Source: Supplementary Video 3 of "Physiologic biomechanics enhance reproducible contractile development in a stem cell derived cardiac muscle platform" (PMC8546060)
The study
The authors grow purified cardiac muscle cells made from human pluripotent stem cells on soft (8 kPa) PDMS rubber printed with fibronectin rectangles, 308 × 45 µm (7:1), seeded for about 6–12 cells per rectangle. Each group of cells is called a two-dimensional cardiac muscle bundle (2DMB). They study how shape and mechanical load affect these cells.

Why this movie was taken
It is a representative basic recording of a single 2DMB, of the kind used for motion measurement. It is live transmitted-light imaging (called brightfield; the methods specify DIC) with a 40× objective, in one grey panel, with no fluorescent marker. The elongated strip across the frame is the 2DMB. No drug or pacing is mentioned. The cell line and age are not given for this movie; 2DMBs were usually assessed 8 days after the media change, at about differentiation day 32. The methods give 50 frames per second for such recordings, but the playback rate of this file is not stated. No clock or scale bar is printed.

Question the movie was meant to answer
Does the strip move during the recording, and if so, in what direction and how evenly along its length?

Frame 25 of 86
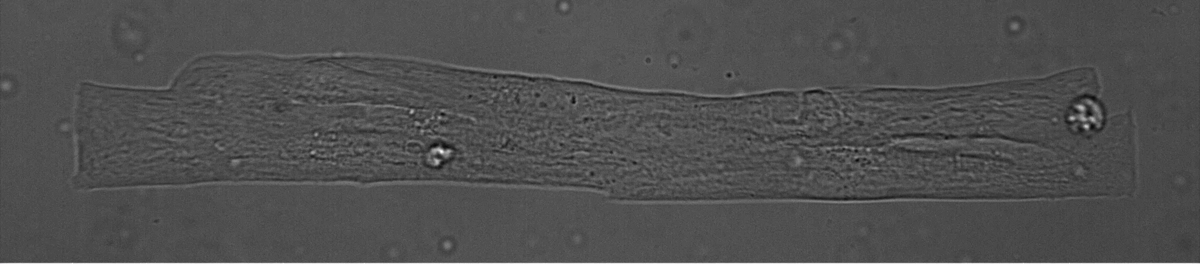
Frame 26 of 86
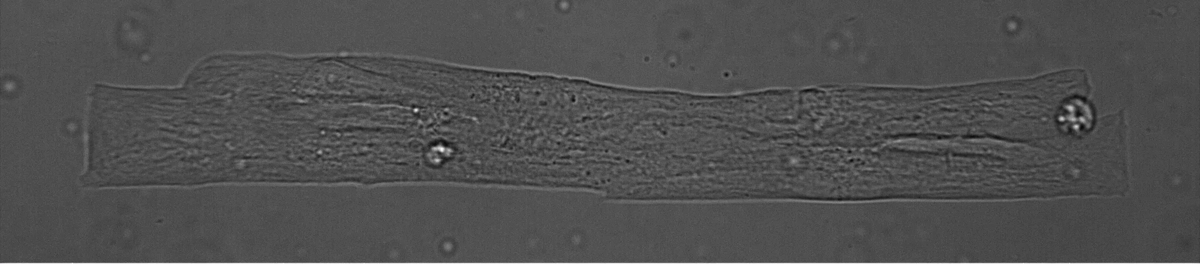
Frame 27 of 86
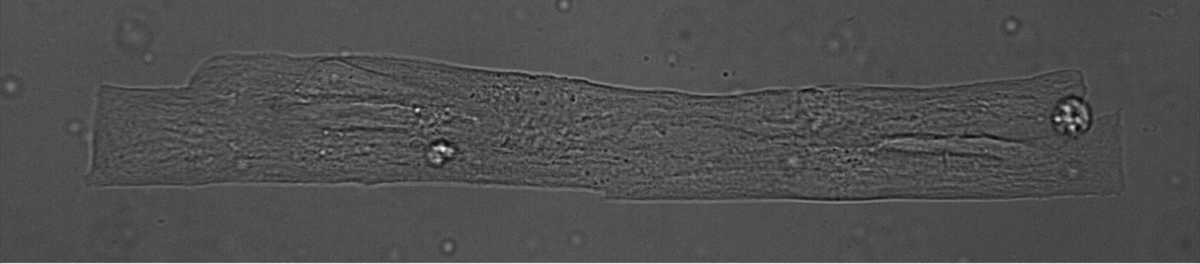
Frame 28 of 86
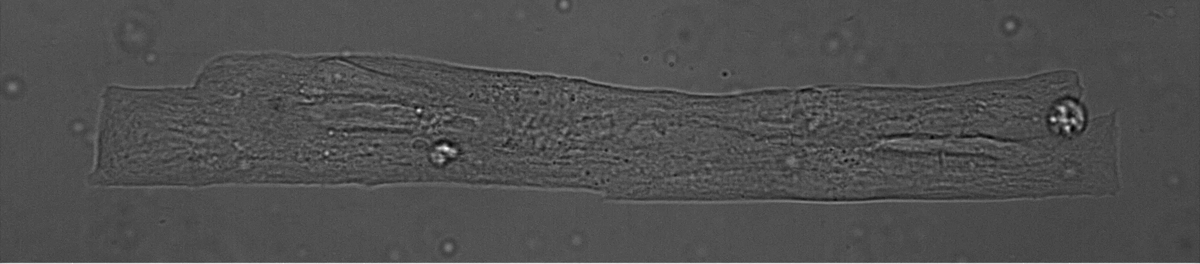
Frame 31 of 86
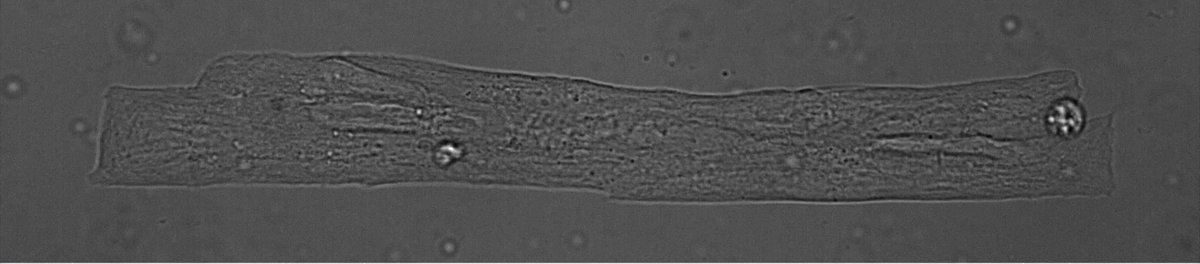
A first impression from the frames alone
The two halves of one bundle peak and relax out of step. Seen: from landmark positions in the notes, the far-end stretch is shortest at about frames 28-29 (about 5.4%) and back at rest length by about 43. The rounded-body stretch is shortest at about 31-34 (about 5.3%) and still about 1% short at 44. Peak strain is similar, so timing differs more than amplitude. Known: conduction across about 300 µm should take only a few milliseconds, much less than this offset. Inference: the delay probably arises downstream of excitation, from differences in calcium handling, myosin kinetics or maturity between cells, or from early-relaxing cells being re-extended by later ones. Whole-bundle shortening would average this away and look like one slower beat.

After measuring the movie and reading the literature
Parts of one heart-muscle strip beat out of step
In the single recorded beat of a tiny lab-grown heart-muscle strip described as contracting evenly, one half is shortest and relaxes about five movie frames (roughly 0.1 s if recorded at 50 frames per second) before the other; a second strip filmed up close shows the same kind of offset, while 11 strips at low magnification show smaller offsets or none.

What cannot be tested comes first: no calcium, voltage, cell-border or pacing data exist for this strip, and it is filmed for one beat. The cause is therefore inference; the timing is seen.

Seen: the left half is shortest at frame 29 and the right at 35, with near-equal peak shortening (5.3% and 5.2%). Half-relaxation differs by 5.1 frames (bootstrap 4.4-6.2), or 4.6 without the rocking granular body. Independent landmarks agree, and a synchronous synthetic strip gives no offset. The neutral point slides from x about 465 to about 700 during the beat. Against a clean two-halves picture: the far-left end is late, a right-hand segment peaks early, the upper band has only a 2-frame peak offset, and two sub-segment times shift when granule patches are dropped.

Repeats: a second bundle at 40x (Video 4) has the same kind of offset in 2 of 2 beats. At 10x (Video 2), 6 of 11 bundles have a half-relaxation offset of at least one frame, 4 are within 0.4 frame, and none reaches four. Those small offsets exceed the tracker's false offset, at most 0.07 frame. This strip has the largest offset in frames of the 12 brightfield bundles, with the caution that Video 2's frame rate is unstated.

Explanation (about 0.55): regions in series with different time courses loading one another. In this strip the offset grows from 0.8 frame at onset to 4.6 at half-relaxation, and a simple delay fits poorly. But this is not a rule: in Video 2 the offset grows in 6 of 11, shrinks in 3 and is unchanged in 2, and amplitude differs at least 1.4-fold between halves in 10 of 11. Electrical delay and uneven mechanics stay open. The first reader's list (calcium, myosin, maturity) is possible but untested; re-extension of early regions by late ones is compatible with the traces, not proven.

The paper describes these bundles as symmetric and homogeneous and plots one curve per bundle (Figs 2 and 8, Suppl. Fig. 11). In this strip that two-region curve gives half-relaxation at 40.4, between halves at 37.2 and 41.8. Nearest known is SarcGraph for the same platform (PMC12784218), which shows regional heterogeneity; strain asynchrony is also an established metric elsewhere (PMC13492994). This is a real new case of a known kind; what is new is the measured size in the paper's own representative movie.

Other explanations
1. Delayed or discontinuous electrical spread (about 0.2 as main cause). For: onset of the late half is later by 0.8 frame here, and by 1.7, 0.9 and 1.0 frame in Video 2 boxes 8, 7 and 2, where box 2 is nearly a pure shift (tau -1.4, stretch 0.99). A weak junction could give such delays. Against in this bundle: the offset multiplies by relaxation and a pure delay fits poorly.
2. Uneven mechanics with similar cells: thickness, adhesion, stiffness, cell number (about 0.2). For: segment shortening ranges 2-8%, and halves differ 1.4-fold or more in 10 of 11 Video 2 bundles. Against here: near-equal peak strain of the halves with a 6-frame peak offset. Not excluded.
3. Tracking, focus or landmark artefact for the half-strip offset (about 0.05). For: image match drops during the beat and some sub-segment times are unstable. Against: bootstrap, three row bands, independent landmarks and synthetic controls.

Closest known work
Nearest: PMC12784218 (opened), SarcGraph for 2DMBs, 2025, sharing author Adam Helms. Same platform; splits bundles into left/centre/right thirds, shows regional sarcomere-length traces 'demonstrating spatial heterogeneity in contractile behavior', and names asynchronous activation as something now visible. Differs: fluorescent reporter method note; no half-to-half relaxation offset or moving neutral point in the passages read. Left as new: the size of the offset in the 2021 paper's own representative movie, and its contrast with that movie's legend.
PMC13492994 (opened): 670 hiPSC-cardiomyocyte microbundles with a peak-strain asynchrony metric and synchrony index. Same measurement idea, different tissue platform (fibroTUG).
PMC13574337 (opened): sarcomere tug-of-war in hiPSC-cardiomyocytes on 5-85 kPa gels, largely stochastic. Same mechanical logic; smaller scale, and random between beats, whereas the regional order repeats in Videos 2 and 4.
PMC12141862 (opened): strain and coordination in cultures; no such offset in passages read.
PMC7429642, PMC10965069, PMC11327019: search results only, not opened.

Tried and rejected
Rejected: granular landmark as the source (offset persists without it); tracker-made offset (synthetic controls at 40x and 10x); one-edge effect (half-relaxation offset in all three bands, a check, though the peak offset is small in the upper band); spliced frames; pure delay for this bundle. Not supported as a rule: offsets always growing after onset (3 of 11 shrink); similar amplitude with different timing (10 of 11 differ at least 1.4-fold). Withdrawn: a firm early-zone/late-zone map, because some sub-segment times change when granule patches are removed. Substrate particles were too sparse to act as an independent clock for each half. The granule's overshoot past rest is not used. The first Video 2 run gave no output and was redone.

